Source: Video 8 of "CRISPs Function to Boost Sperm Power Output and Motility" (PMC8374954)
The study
The authors film mouse sperm at high speed and analyse tail movement mathematically, to test what the cysteine-rich secretory proteins CRISP1, CRISP2 and CRISP4 do in sperm motility. Sperm meet CRISP1 and CRISP4 in the epididymis.

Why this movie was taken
It is the representative recording for Crisp1/4 double knockout mice, in a set of eight covering four knockout lines and their wild types. Sperm from the cauda epididymis were placed in modified TYH medium with low BSA, so that heads stick to the glass and the tail beats freely, and imaged at 25°C within 10–15 min of collection. Single-panel dark-field view, 20x objective, no fluorescent marker; bright means scattered light. Nominal acquisition was 400 frames per second, slightly slower for some mutant sperm; the file repeats frames, so its exact time base is unsure. No clock or scale bar; mouse sperm are about 110 µm long.

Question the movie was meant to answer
How does the tail of a tethered sperm lacking CRISP1 and CRISP4 beat, in shape, extent along its length, rhythm and regularity?

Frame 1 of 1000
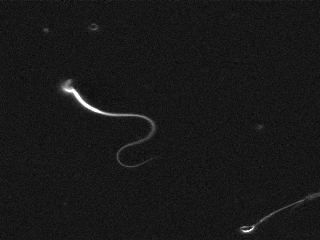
This is a mouse sperm from the cauda epididymis, held to the glass by its head so that the force its tail makes goes into bending rather than swimming. Dynein motors burn ATP to slide the axoneme's microtubule doublets past one another. Because the doublets are anchored at the neck, sliding becomes bending, and alternating activity on opposite sides normally sends bends from neck to tip. The midpiece, wrapped in mitochondria and stiffened by thick outer dense fibres, scatters the most light. The principal piece tapers as those fibres thin, so it grows fainter and more flexible. Sperm normally acquire CRISP1 and CRISP4 in the epididymis; in other work both modulate ion channels, including calcium-permeable ones, which could affect waveform. This cell developed without either, and the test is whether its beat still forms, spreads and repeats normally.

Here the tail is strongly bent. The midpiece arcs gently beyond a sharp angle near the neck, while the principal piece carries two tight bends of opposite sense, the distal one almost a hairpin. So the mutant tail can bend along most of its length, most sharply where it is thinnest. That fits a wave caught in passage, but one frame cannot show propagation, rhythm or regularity. A neighbouring sperm holds a much straighter visible tail.

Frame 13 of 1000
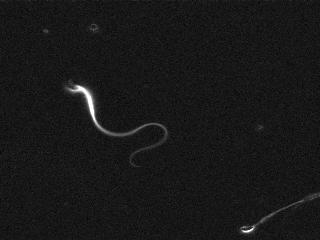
The mutant tail is now visibly propagating bends from neck toward tip, so the axoneme can pass sliding activity along its length without CRISP1 and CRISP4. The sharp angle at the neck, now seen to be a new bend starting, broadens into the proximal midpiece. The midpiece swings as it bends, and its earlier gentle arc moves into the anterior principal piece and tightens. The next bend also shifts outward, and the distal hairpin has less visible tail beyond it, as expected when a bend nears the tip, though a tip leaving focus could exaggerate this.

Neighbouring bends keep opposite senses, which fits dynein activity alternating between the two sides of the axoneme. The stiff midpiece takes part, so force is not confined to the flexible distal tail. The head changes appearance slightly, probably rocking on its attachment against the tail's torque. The motion is smooth, but less than a full cycle is shown, leaving rhythm and regularity open. The neighbouring sperm's tail stays nearly still.

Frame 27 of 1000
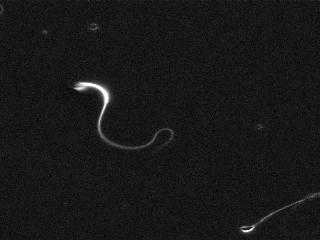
The new bend has grown and moved down the midpiece, so dynein-driven sliding in this mutant is strong enough to curve even its stiffest region. What was a sharp turn beside the neck is now an arc of more than a right angle, tightest toward the midpiece's far end. Ahead of it, the opposite bend moves farther into the principal piece and opens into a broad U. The following bend tightens into a small loop nearer the tip, probably because thinner outer dense fibres resist bending less there.

The small terminal hook, last of the bends, disappears as the end of the tail fades. It probably ran off the tip, although the tip leaving the focal plane could hide it. Bends thus keep their order while changing shape as they travel. The head shifts and turns slightly, consistent with a flexible attachment giving under the midpiece's torque. No reverse bend has clearly started at the neck, so the cycle is incomplete and rhythm remains untested.

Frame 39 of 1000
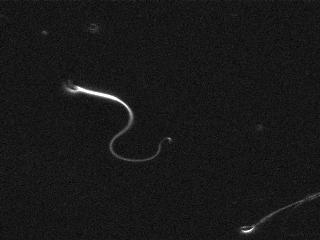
The principal bend now leaves the midpiece and enters the anterior principal piece, so this mutant axoneme passes a large bend across the junction between its stiffest and more flexible regions without stalling. Behind it the midpiece straightens, starting nearest the neck. Dyneins that drove the bend are probably switching off there, with elastic recoil of the outer dense fibres, the opposing dyneins, or both pulling the shaft back. A straight midpiece is the expected stage before a reverse bend, but none is clear yet, so the half-cycle is not closed.

The opposite bend keeps its place ahead, moving outward as a U, while the distal loop shrinks steadily to a small hook at the tip. This favours bends running off the end, although the tip may also be tilting out of focus. The head backs away slightly and changes its outline, probably pivoting or rolling as the straightening midpiece pushes on it; the still neighbour argues against drift.

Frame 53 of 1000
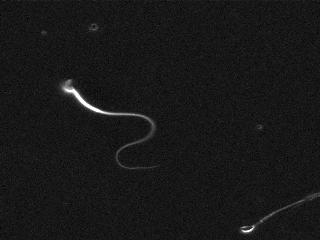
The mutant axoneme now reverses at its base: dyneins driving the opposite direction of bending have probably taken over in the midpiece, closing the half-cycle left open before. The reverse bend starts just beyond the neck and deepens smoothly until most of the midpiece is curved. It turns the midpiece through only about 38°, against roughly 115° for the principal bend, and its growth is already slowing. This hints at an unequal beat, though one half-cycle each way cannot establish it. Switching sides at the base therefore does not require CRISP1 and CRISP4.

The principal bend meanwhile travels farther down the principal piece with its curvature largely kept, and the opposite bend ahead moves into the distal tail. The terminal hook straightens and is lost early, leaving an almost straight, faint end. This supports bends running off the tip, though its brief bright spot and fading suggest the tip also moves through depth. The head again changes outline, probably rolling or pivoting under the reversed torque. One reversal cannot show regularity.

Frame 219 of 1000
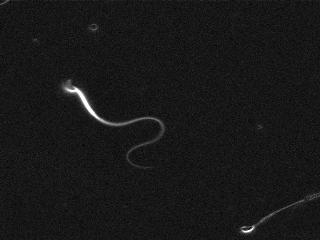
The mutant axoneme has settled into a repeating beat: dyneins on opposite sides keep alternating, and the tail now returns through nearly the same shapes. One cycle takes roughly 50 file frames, and the match with the earlier reversed stage fits about three cycles since then, although repeated frames prevent a reliable frequency. The rhythm therefore does not visibly drift or stall without CRISP1 and CRISP4, though only a few cycles have been sampled.

The beat is unequal at its base. The principal bend again curves the midpiece through about a right angle, whereas the reverse bend stays shallow there and becomes a deep U only in the principal piece. This resolves the asymmetry left open earlier. Unequal dynein drive or passive stiffness could cause it; calcium tunes asymmetry in other work, but only wild-type comparison can implicate the knockout. The head also regains its outline and place, so its attachment probably yields elastically. A sharpening angle at the neck now begins the next principal bend.

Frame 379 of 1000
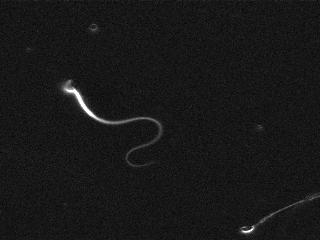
The mutant sperm keeps the same beat, so its dyneins are still switching sides on schedule with no sign of fatigue. Over about three more cycles, the tail returns to almost the same S shape and bend depth. It is only slightly earlier in the stroke, with the reverse bend still in the midpiece. These cycles took about 54, 57 and 53 file frames, close to the earlier estimate. This strengthens the case for a stable rhythm without CRISP1 and CRISP4, in one cell.

The stroke is unequal mainly in depth and only mildly in time. The principal bend builds in the midpiece in about 15 file frames and straightens in about 17, while the shallow reverse bend occupies about 21. The midpiece is therefore not thrown rapidly one way and returned slowly; the principal bend simply gains far more angle in a similar time. Stronger dynein drive on one side, or asymmetric outer dense fibres, could cause this.

The tip flashes and fades at the same stage of each beat, and the head changes outline once per beat. In other work, swimming mouse sperm that do not complete a roll give a similar once-per-beat signal from attempted rolls (PMC4354980). Out-of-plane bending or partial rolling is therefore probably part of each beat, not chance tilting.

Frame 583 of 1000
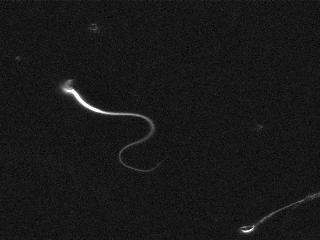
The mutant axoneme is still beating after about four more cycles, but its pace and depth are not perfectly even. After a cycle of about 53 file frames comes the longest so far, about 59, in which the reverse bend curves the midpiece through about 50°, against 31–46° before. The next cycle is short, about 47, and begins with an unusually shallow principal bend of about 100°. Uneven frame repetition could alter the intervals but not the bend angles. The base may have switched back late, letting the reverse bend grow further, though a shift in the attachment or some rolling could contribute. The normal sequence then resumes, so this is variation rather than failure.

Each principal bend survives from neck to tip but takes about one and three-quarter cycles, so a new one is already curving the midpiece while its predecessor ends as the terminal hook. Sustained sliding along the principal piece, rather than a passive tail dragged by its base, probably maintains these deep bends without CRISP1 and CRISP4.

The repeat is also inexact distally. When the midpiece reached a similar stage one cycle before, the last part of the tail was nearly straight beyond its bend; now it forms a rounder, wider U. The thin distal tail probably responds more to small changes in drive, drag or rolling, though tilt through focus could contribute.

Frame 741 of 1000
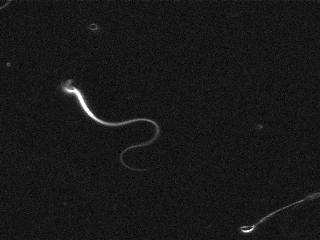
The mutant sperm is still cycling vigorously: about three beats later its dyneins have brought the tail back through nearly the same S shape, slightly further into the stroke. The reverse bend is now passing from the midpiece into the principal piece, while the neck angle sharpens as the next principal bend starts. These cycles took about 49, 51 and 52 file frames, slightly fewer than most before, a change that uneven frame repetition could produce. The rounder distal U also recurs when the midpiece matches the previous note's stage, so that tip shape was not a single accident; small distal differences remain.

The repeated cycle narrows the cause of the asymmetry. Because the same midpiece bends through more than a right angle one way but only about 35–45° the other, uniform stiffness cannot explain it. Direction-dependent dynein drive, a built-in curvature or asymmetric outer dense fibres probably contribute. In free mouse sperm that do not roll, such bias curves the swimming path into circles, whereas regular rolling averages it out (PMC4354980); here the head's attachment holds against it. In other work most tethered wild-type mouse sperm also have a midpiece curved on average to one side (PMC8159377), so bias alone is not a sign of missing CRISPs. Whether losing CRISP1 and CRISP4 changes its size remains untested here.

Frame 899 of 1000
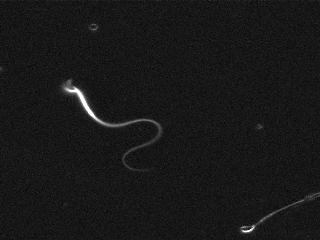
The mutant axoneme keeps its programme: three more cycles at about 52 file frames each return the tail to almost the same stage, with the reverse bend leaving the midpiece and the neck angle sharpening again. That makes about 17 cycles without a visible pause or loss of depth, so ATP supply and dynein switching appear stable on this short scale. In other work, midpiece mitochondria and principal-piece glycolysis both supply ATP; this movie cannot separate them.

The asymmetry is strongest at the base. The principal bend is already deep in the midpiece, but the reverse bend starts shallow and gains curvature in the principal piece, so distally both are deep. Dyneins there probably add active bending, aided by lower stiffness. This points to a midpiece bias, perhaps from its outer dense fibres, more than uniformly one-sided drive along the tail.

The distal bend is slightly less rounded than before, within the variation already seen.

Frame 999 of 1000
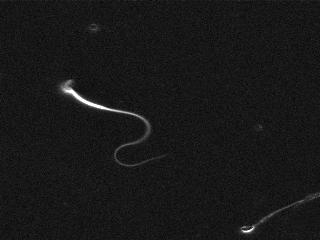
The mutant axoneme carries one principal bend from start to finish across this interval. The bend forming at the neck in the previous note curves the midpiece, crosses the principal piece, tightens into a small terminal hook and has now run off the tip. Its trip takes about 90 file frames, roughly one and three-quarter cycles. Its successor already occupies the principal piece, while the shallow reverse bend returns to the midpiece.

The latest cycle took slightly longer, about 54–56 file frames, within the variation already seen, making roughly 19 overall with no progressive loss of depth. The thin end also differs slightly, lying straighter or more tilted from beat to beat.

In this one cell, then, dynein switching and bend propagation persist along the whole tail without CRISP1 and CRISP4. The beat is regular overall but biased at its base. Whether its frequency, bias or amplitude is abnormal needs wild-type sperm and a reliable time base.

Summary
This tethered Crisp1/4 double-knockout sperm runs a self-sustaining beat. Dyneins slide the microtubule doublets, anchorage at the neck turns sliding into bending, and the active side probably alternates. The principal bend starts at the neck, curves the midpiece through about 100–119°, and enters the principal piece by frame 39. A reverse bend starts in the midpiece by frame 53, only about 30–50° there but as deep as the principal bend farther out. Each principal bend takes about 90 file frames to reach the tip, so successive waves share the tail, and terminal hooks shrink and vanish there.

About 19 beats follow, averaging 53 file frames, without pause or progressive decline. The beats are not identical: the largest reverse swing, near frame 487, falls in the longest cycle and is followed by the shortest. The head rocks in step, so midpiece excursion is not pure bending. The neighbouring sperm stays nearly still.

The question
The movie answers this partly: clearly for the shape and extent of one cell's beat, less so for rhythm. The tail forms travelling S-shaped waves from neck to tip, including the stiff midpiece (frames 1–53; one bend's full journey, 899–999). The beat is asymmetric at its base and nearly balanced distally. It is rhythmic, and similar shapes recur at frames 219 and 741, but cycles range from roughly 47 to 59 file frames. No frequency can be read from the file: two wild-type recordings, both reported at 7.3 Hz, repeat every 37 and 80 file frames.

In the paired wild-type recording, the midpiece bends only about 25–30° each way. Another wild-type sperm bends about 30° one way and 50–60° the other. This mutant's one-sided midpiece bend is therefore deeper than in either, but single cells with different tethering cannot make it a knockout defect. Most tethered wild-type mouse sperm have some midpiece bias (PMC8159377).

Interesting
First, the two bends differ greatly in depth but little in timing. The principal bend builds in the midpiece in about 15 file frames and straightens in 17; the shallow reverse bend lasts about 21. One-sided dynein drive, built-in curvature or asymmetric outer dense fibres could cause this. I am confident of the pattern, not the cause. Compare midpiece curvature in many wild-type and knockout sperm while varying calcium, and in demembranated sperm at fixed calcium and ATP.

Second, midpiece swing and period fluctuate; beats around frames 500–760 average about 50 file frames, against 53–54 before and 53 after. This could reflect noisy dynein switching, changing signals or a shifting attachment. I am confident of the swing variation and unsure of the timing, because frames may be repeated unevenly. Original timestamped frames, head-angle correction and calcium imaging would separate these.

Third, the head's outline changes once per beat, and in most beats the tip flashes at the same stage, just as the terminal hook leaves it. Attempted rolls give a once-per-beat optical signal in swimming mouse sperm (PMC4354980), so partial rolling or out-of-plane bending is likely. I am confident of the coupling but not its three-dimensional form. High-speed holographic or multifocal imaging could resolve it and compare genotypes.

